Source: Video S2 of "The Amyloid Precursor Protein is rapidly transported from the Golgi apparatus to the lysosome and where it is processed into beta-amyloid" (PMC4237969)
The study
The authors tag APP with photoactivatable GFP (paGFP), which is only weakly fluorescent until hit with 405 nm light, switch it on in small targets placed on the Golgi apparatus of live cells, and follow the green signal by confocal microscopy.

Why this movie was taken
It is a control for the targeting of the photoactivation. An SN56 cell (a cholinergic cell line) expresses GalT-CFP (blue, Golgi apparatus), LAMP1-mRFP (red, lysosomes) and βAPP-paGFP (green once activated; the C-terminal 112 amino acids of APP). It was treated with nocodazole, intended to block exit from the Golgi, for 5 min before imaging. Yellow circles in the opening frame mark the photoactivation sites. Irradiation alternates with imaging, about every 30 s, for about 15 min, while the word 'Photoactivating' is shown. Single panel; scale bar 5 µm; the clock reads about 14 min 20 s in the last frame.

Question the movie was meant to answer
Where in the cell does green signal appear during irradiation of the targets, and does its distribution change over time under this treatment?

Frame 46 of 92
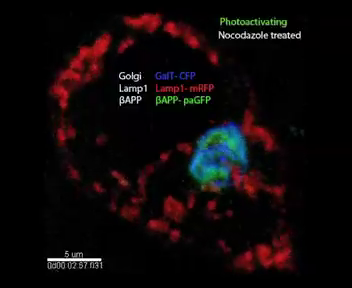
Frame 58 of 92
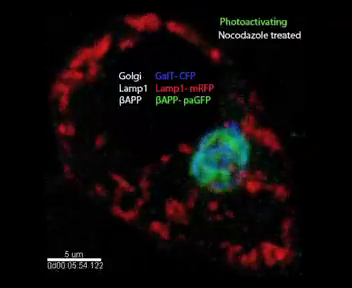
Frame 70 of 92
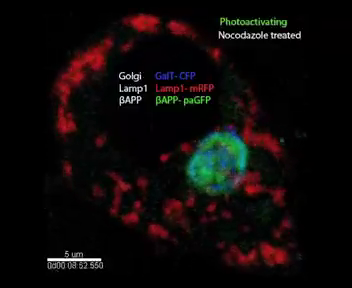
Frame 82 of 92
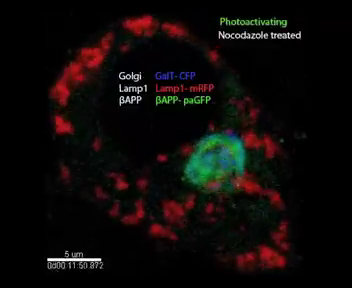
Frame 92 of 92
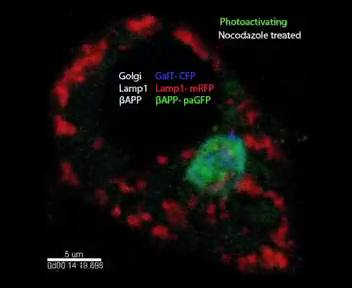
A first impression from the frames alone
Faint green haze grows outside the Golgi while the Golgi itself is on a plateau. Seen: the haze becomes visible after about 3 to 6 min, rises to the end, and stops at the boundary of the presumed nucleus. It covers a large area, so its total may not be negligible. Inference: this could be slow export that continues despite nocodazole (small carriers, plasma membrane), retrograde flow or direct activation in the ER, or 405 nm-induced autofluorescence. For a control meant to show confinement, this is the main exception.

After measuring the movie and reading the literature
Green signal slowly leaks beyond the targeted Golgi
In a control cell meant to show that light-activated APP stays in the Golgi, a faint green haze slowly fills the cytoplasm but not the nucleus; it is seen in both nocodazole-treated cells examined, and what it consists of is untested.

The decisive tests are missing: no cell without paGFP, no ER marker, no irradiation beside the Golgi. What follows establishes a haze, not its cause.

The movie is a control. If nocodazole holds APP in the Golgi, green should stay there. Mostly it does. The Golgi reaches about 115 by 6 min and stays level, while LAMP1-poor cytoplasm climbs from 2 to 12. The presumed nucleus stays at 0.2-0.3 and the outside falls. At equal distance from the Golgi, cytoplasm gains 12-13 and nucleus under 0.1, so scatter or gain are poor explanations, though black clipping could hide weak nuclear signal. The cell edge does not brighten. The leaked share is somewhere between 8 and 43% of in-plane gain, depending on unknown display settings.

Haze was measured in 3 of 5 other movies, and in 2 of 2 nocodazole cells: S9, S7 and S8. S6 shows it only by eye and S3 cannot be judged.

One of my own earlier arguments failed. Distance bins suggested that haze spreads outward from the Golgi, but across 69 spatial blocks there is no significant trend (p = 0.32). The haze is also greyer and bluer than most S8 signal of the same brightness. Both leave room for autofluorescence produced by 405 nm light.

The best inference, about even odds, is APP still on membrane, probably ER, either activated there because the beam passes beyond the Golgi, or returned from the Golgi. The support is mostly from other cells: in S8 green spreads slowly, with a far/near ratio near 0.3 where a crude model of a free protein gives 0.99, and the nucleus stays dark; in S7 haze appears with gamma-secretase inhibited. Against it, no reticulum is resolved, and Fig. S2 shows mostly punctate APP. Slow export in small carriers stays open.

The paper says 'almost exclusively' Golgi and 'almost no fluorescence' elsewhere. Fig. 2e shows a trace at 15 min and the Fig. 2f Z-stack looks black outside the Golgi. The paper treats diffuse green as cleavage only for the Swedish construct. The nearest other paper opened concerns Golgi-to-ER control with APP as reporter, not this haze.

So the observation stands as an ordinary kind of photoactivation leak. What is new is its measurement in this control, and a reason to retest the paper's reading of diffuse green as cleaved tag in one filmed cell.

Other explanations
(1) Slow Golgi export despite nocodazole, as unresolved carriers or surface, about 18%. For: rise continues over the Golgi plateau; late bright dots; only 5 min of drug. Against: no rim gain (1.0 at the edge, a check, so surface delivery in this plane is not supported); S9 has it with cytochalasin too.
(2) 405 nm-induced autofluorescence, about 20%. For: blue and red rise with green; the far haze (blue/green 0.82) is bluer than most S8 signal of similar brightness (0.24-0.57); roughly simultaneous rise across the cell fits; nucleus can be spared. Against: strip and patches are distinctly green; S8 is far greener and brighter, but that is another cell and construct. CFP is collected at 475-525 nm, so GFP or displaced GalT-CFP could also add blue (Golgi blue 105 to 71, a check, or bleaching).
(3) Cleaved soluble tag, about 5%. Against: dark nucleus, slow S8 front, S7. For: in Fig. S2 a weak perinuclear CFP rim lacks HA stain, so some tag there may be cleaved or HA less sensitive.
(4) Focus, scatter or display scaling, about 7%. Against: nucleus and outside do not rise.

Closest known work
PMC4237969, the source (opened, passages and Figs 2, 4, 5, S2, S3): nearest. Same cells and method; reports diffuse green for APPsw as cleaved tag, not in the nocodazole controls.
PMC7140897 (opened, passages): Golgi-to-ER transport controlled by PSMD14, with APP as screening reporter. Makes return to ER plausible; passages read contain no nocodazole or paGFP haze.
PMC3715505 (opened, passages): released APP tail enters the nucleus when Fe65 is coexpressed. Differs: needs coexpression.
PMC4530959 (abstract only): Golgi-to-ER tubules for Golgi matrix proteins.
Left as new: only the measurement that haze rises in the nocodazole control during the Golgi plateau and spares the nucleus. From memory, not found: Golgi-enzyme cycling through ER under nocodazole; VSVG export without microtubules. Leads only.

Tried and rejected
Outward wave in the main movie: bins suggested it, block test did not (p = 0.32); dropped. Lysosome movement: ever-red pixels excluded, rise persists. Gain, offset, scatter: nucleus flat, outside falls. Colour test for autofluorescence: inconclusive, leaning slightly towards a non-GFP part. S9: cytoplasm below the Golgi gains 16.8 green but also 9 in each other channel, nucleus 1.7-1.8 in all; crescent gains 40. S9 chase: cell moves, display jumps, and the crescent falls before irradiation ends, so no rate. S6: baseline contaminated. Leaked fraction: not recoverable.

